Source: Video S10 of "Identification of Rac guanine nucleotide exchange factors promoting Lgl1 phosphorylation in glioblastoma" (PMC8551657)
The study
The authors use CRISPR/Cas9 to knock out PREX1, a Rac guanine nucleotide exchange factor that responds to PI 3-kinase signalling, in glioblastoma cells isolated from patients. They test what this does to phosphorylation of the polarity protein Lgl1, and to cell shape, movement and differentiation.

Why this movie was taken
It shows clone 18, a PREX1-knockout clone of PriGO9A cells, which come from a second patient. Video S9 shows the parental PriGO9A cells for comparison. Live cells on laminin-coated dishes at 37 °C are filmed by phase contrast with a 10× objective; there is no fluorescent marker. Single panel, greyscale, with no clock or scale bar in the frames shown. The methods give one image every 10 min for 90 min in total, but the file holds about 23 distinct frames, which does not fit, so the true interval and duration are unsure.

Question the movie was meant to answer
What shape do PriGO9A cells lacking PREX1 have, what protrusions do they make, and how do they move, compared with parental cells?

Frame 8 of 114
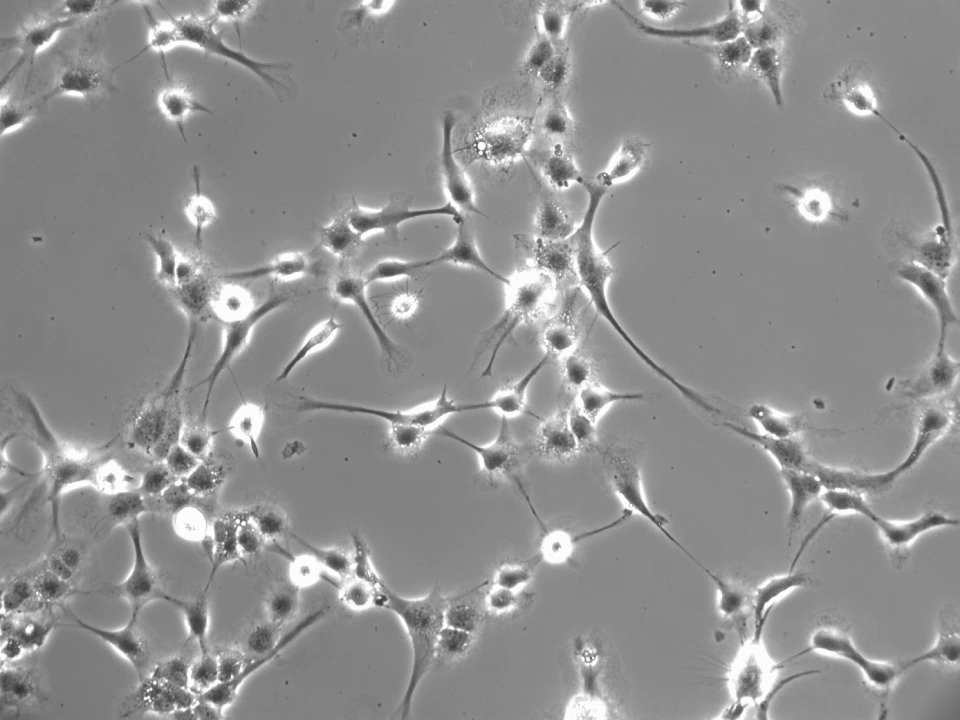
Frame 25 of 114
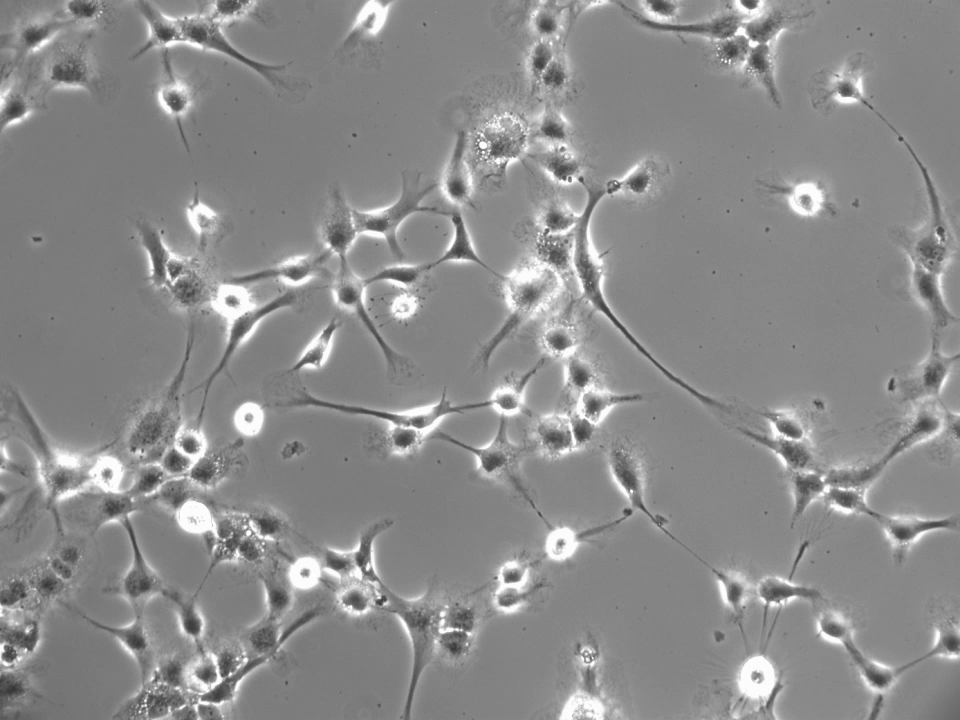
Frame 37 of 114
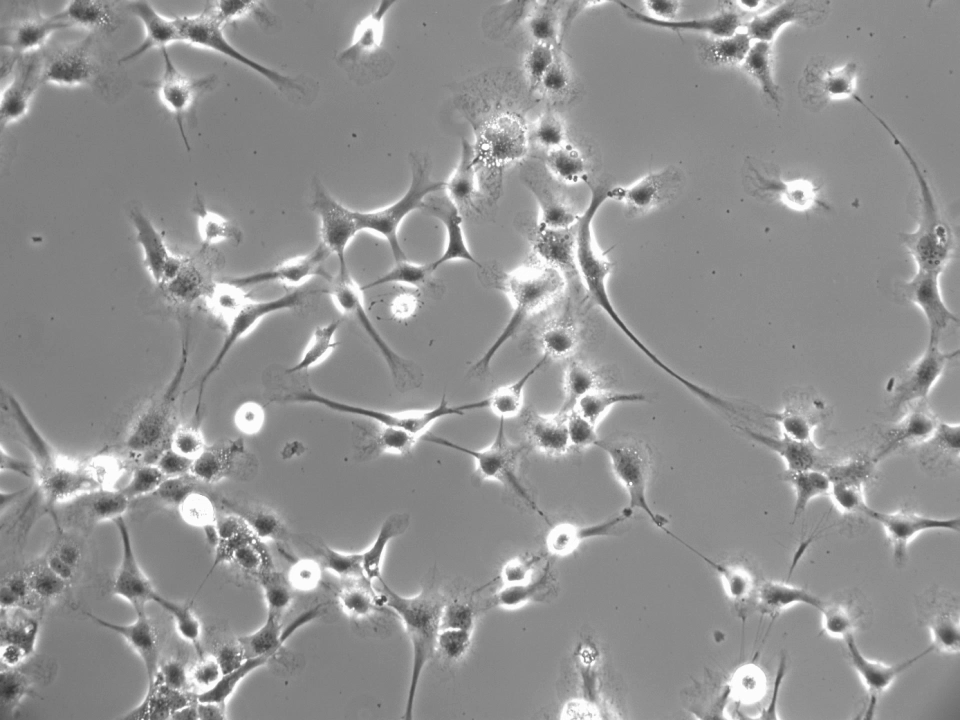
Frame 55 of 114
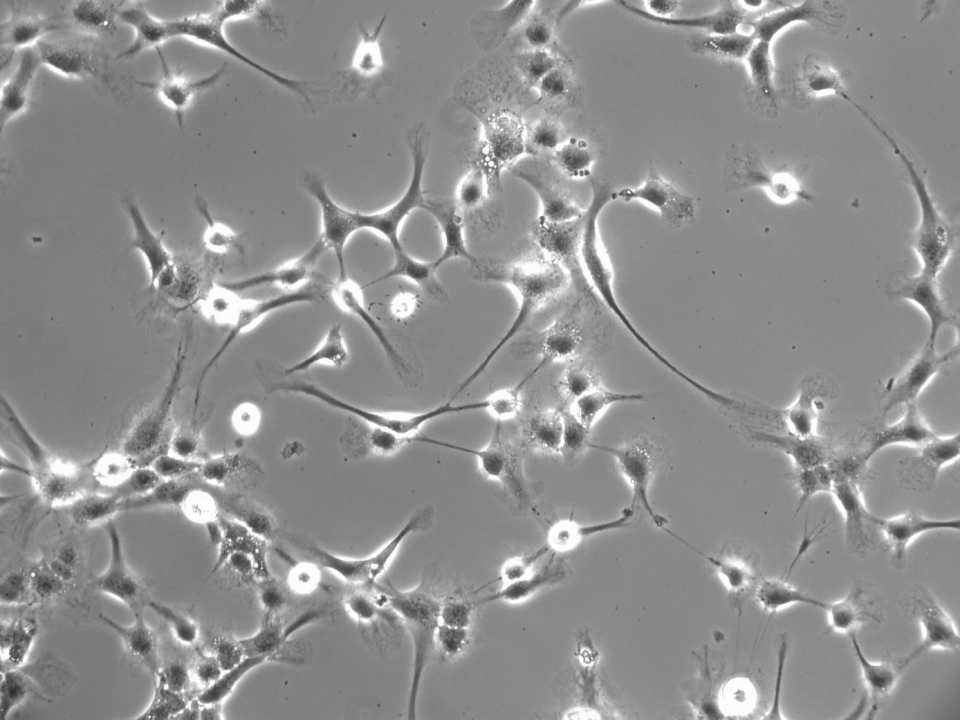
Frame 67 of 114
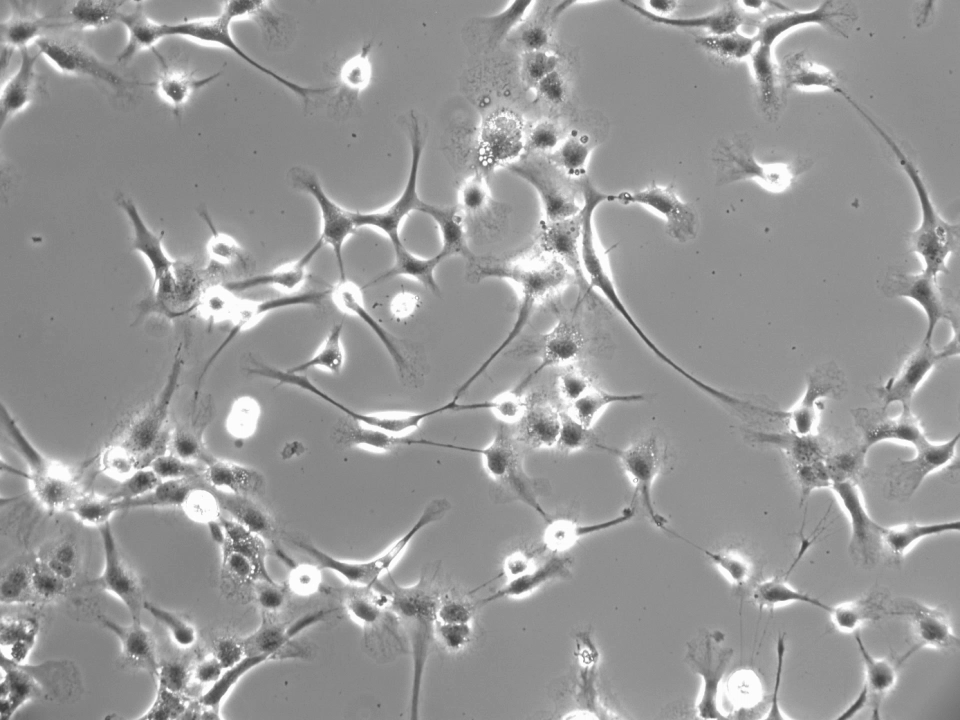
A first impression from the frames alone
Probable three-way division after a longer round phase, with the products respreading. Seen: a broad flat cell rounds early, remains a tethered sphere through 79, becomes lobed near 85-87, and is replaced by three bodies with dark centres that flatten by 103-109. Its round phase outlasts that of the cell that divided in two. Inference: a multipolar mitosis, with the large flat starting cell possibly polyploid. A fan-shaped neighbour beside it from about 67 could contribute a body, so the count is less than certain. One event cannot be linked to PREX1 loss.

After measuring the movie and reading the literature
One glioblastoma cell appears to divide in three
In a film of PREX1-knockout glioblastoma cells, one unusually large round cell appears to split into three cells that flatten out around a shared meeting point, although one of the three could still be a neighbour at the image edge.

What could not be tested comes first: there is no DNA, spindle or ploidy marker, the cleavage falls between images, and the field ends just below the event. Three nuclei, three poles and a polyploid mother are therefore inference.

What is seen is one event. In Video S10 a large flat cell draws in, becomes a tethered bright sphere, turns lobed at frame 85, and is replaced at 91 by three bodies that flatten by 109 around a Y-shaped bright border. The file has only 19 distinct images, so this rests on about five real images.

The best check is a cell in the same movie that divides in two, leaving dark centres flanking one straight bright border. The event looks like that pattern with three products. The sphere is about 1.3 times wider than this control, halo included, which suits a polyploid mother without showing it.

Some measurements go against the first reader. The longer round phase is 12 intervals against 9 if counted from frame 13, but 11 against 10 under a stricter roundness criterion, within sampling error. The three dark spots are unequal and together no larger than the control's pair, though the threshold misses a nucleus in the control too.

The main rival is a two-way division plus a neighbour. Parental Video S9 contains just such a mimic. Here the fan-shaped neighbour stays separate. A bottom-edge neighbour is parted from the lower body by a bright ridge at frames 91-97, but the ridge later fades, so this rival is weakened rather than excluded. I put a three-way division at about 75%.

Three of five other movies gave four two-way divisions, one only probable; two gave none that could be judged. One apparent three-way event in about six divisions supports no rate and no link to PREX1 loss.

The paper uses this movie for shape and motility; Fig. 8 shows its first image and motility plots, and the text does not discuss divisions of these cells. It reports three PREX1 alleles and likely chromosome 20 gain, so an aneuploid background is expected. The nearest paper I opened reports spontaneous, survivable tripolar mitosis in MCF10A cells. A 2015 paper, seen only by title there, concerns multipolar mitoses in glioblastoma cells. Longer metaphase is known for multipolar mitoses. What is left as new is one unreported instance of a known cancer-cell behaviour.

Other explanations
1. Two-way division plus a bottom-edge neighbour as third body, about 18%. For: a cell edge lies under the sphere at 73-79, the field ends at y 720, and S9 shows just such a mimic (x 896, y 434). Against: at 91-97 a bright ridge separates that cell from the lower body, and the three bodies emerge and respread together. The fan-shaped neighbour is excluded by tracking.
2. Stacked cells, or a multinucleate cell cleaving incompletely with later refusion, about 6%. For: large granular starting cell; later fate not filmed. Against: one smooth sphere for many images and bright borders between all three bodies.
3. Encoding or splice artefact, <1%: repeats are regular and the event spans several distinct images.
4. A consequence of PREX1 loss (a cause, compatible with the main reading): cannot be tested with one event.

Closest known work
Nearest opened: PMC13325660 (passages). Spontaneous tripolar mitosis at about 1-2% in MCF10A, 99.4% survival, PTEN attenuation linked to viable multipolar mitosis. Same: spontaneous, three products. Differs: mammary cells, DNA label, large numbers.
PMC2289843 (passages opened): multipolar mitoses in cancer and transformed cells have longer metaphase; 88 and 40 min in two HEK293 movies. Same: three or more products. Differs: H2B-GFP, other cells.
PMC6721694 (passages opened): polyploid cells give multipolar divisions after heat. Differs: induced, other tumours.
PMC8469755 (passages opened): P-Rex1-knockout PC12 cells proliferate slowly, with more G1 and less G2/M; no multipolar division in the passages read.
PMC4490568 (abstract only): Tiam1/Rac/Pak at centrosomes in spindle formation; a different exchange factor.
Not opened, no PMC id found: Telentschak et al. 2015, Oncology Reports, 'Cytokinesis Failure and Successful Multipolar Mitoses Drive Aneuploidy in Glioblastoma Cells', title seen as reference 13 of PMC13325660 (a title search did not return it). By title, the same phenomenon in the same tumour type.
Left as new: only this single unreported instance in PriGO9A clone 18.

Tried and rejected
Fan-shaped neighbour as third body: rejected, stays separate. Second three-way division in parental S9 (896,434): rejected, daughters beside a neighbour already there. S9 (812,504) and S11 (915,279): clearly two products. Trilobed chromosome plate inside the sphere: core changes shape but saturation prevents a call. Firm mitotic delay: not kept, depends on the roundness criterion. Area of the starting flat cell: segmentation missed it, no area claimed. Dark-spot area as a test of ploidy: unreliable, since it misses a nucleus in the two-way control. PREX1 and multipolar mitosis in the literature: nothing direct found.

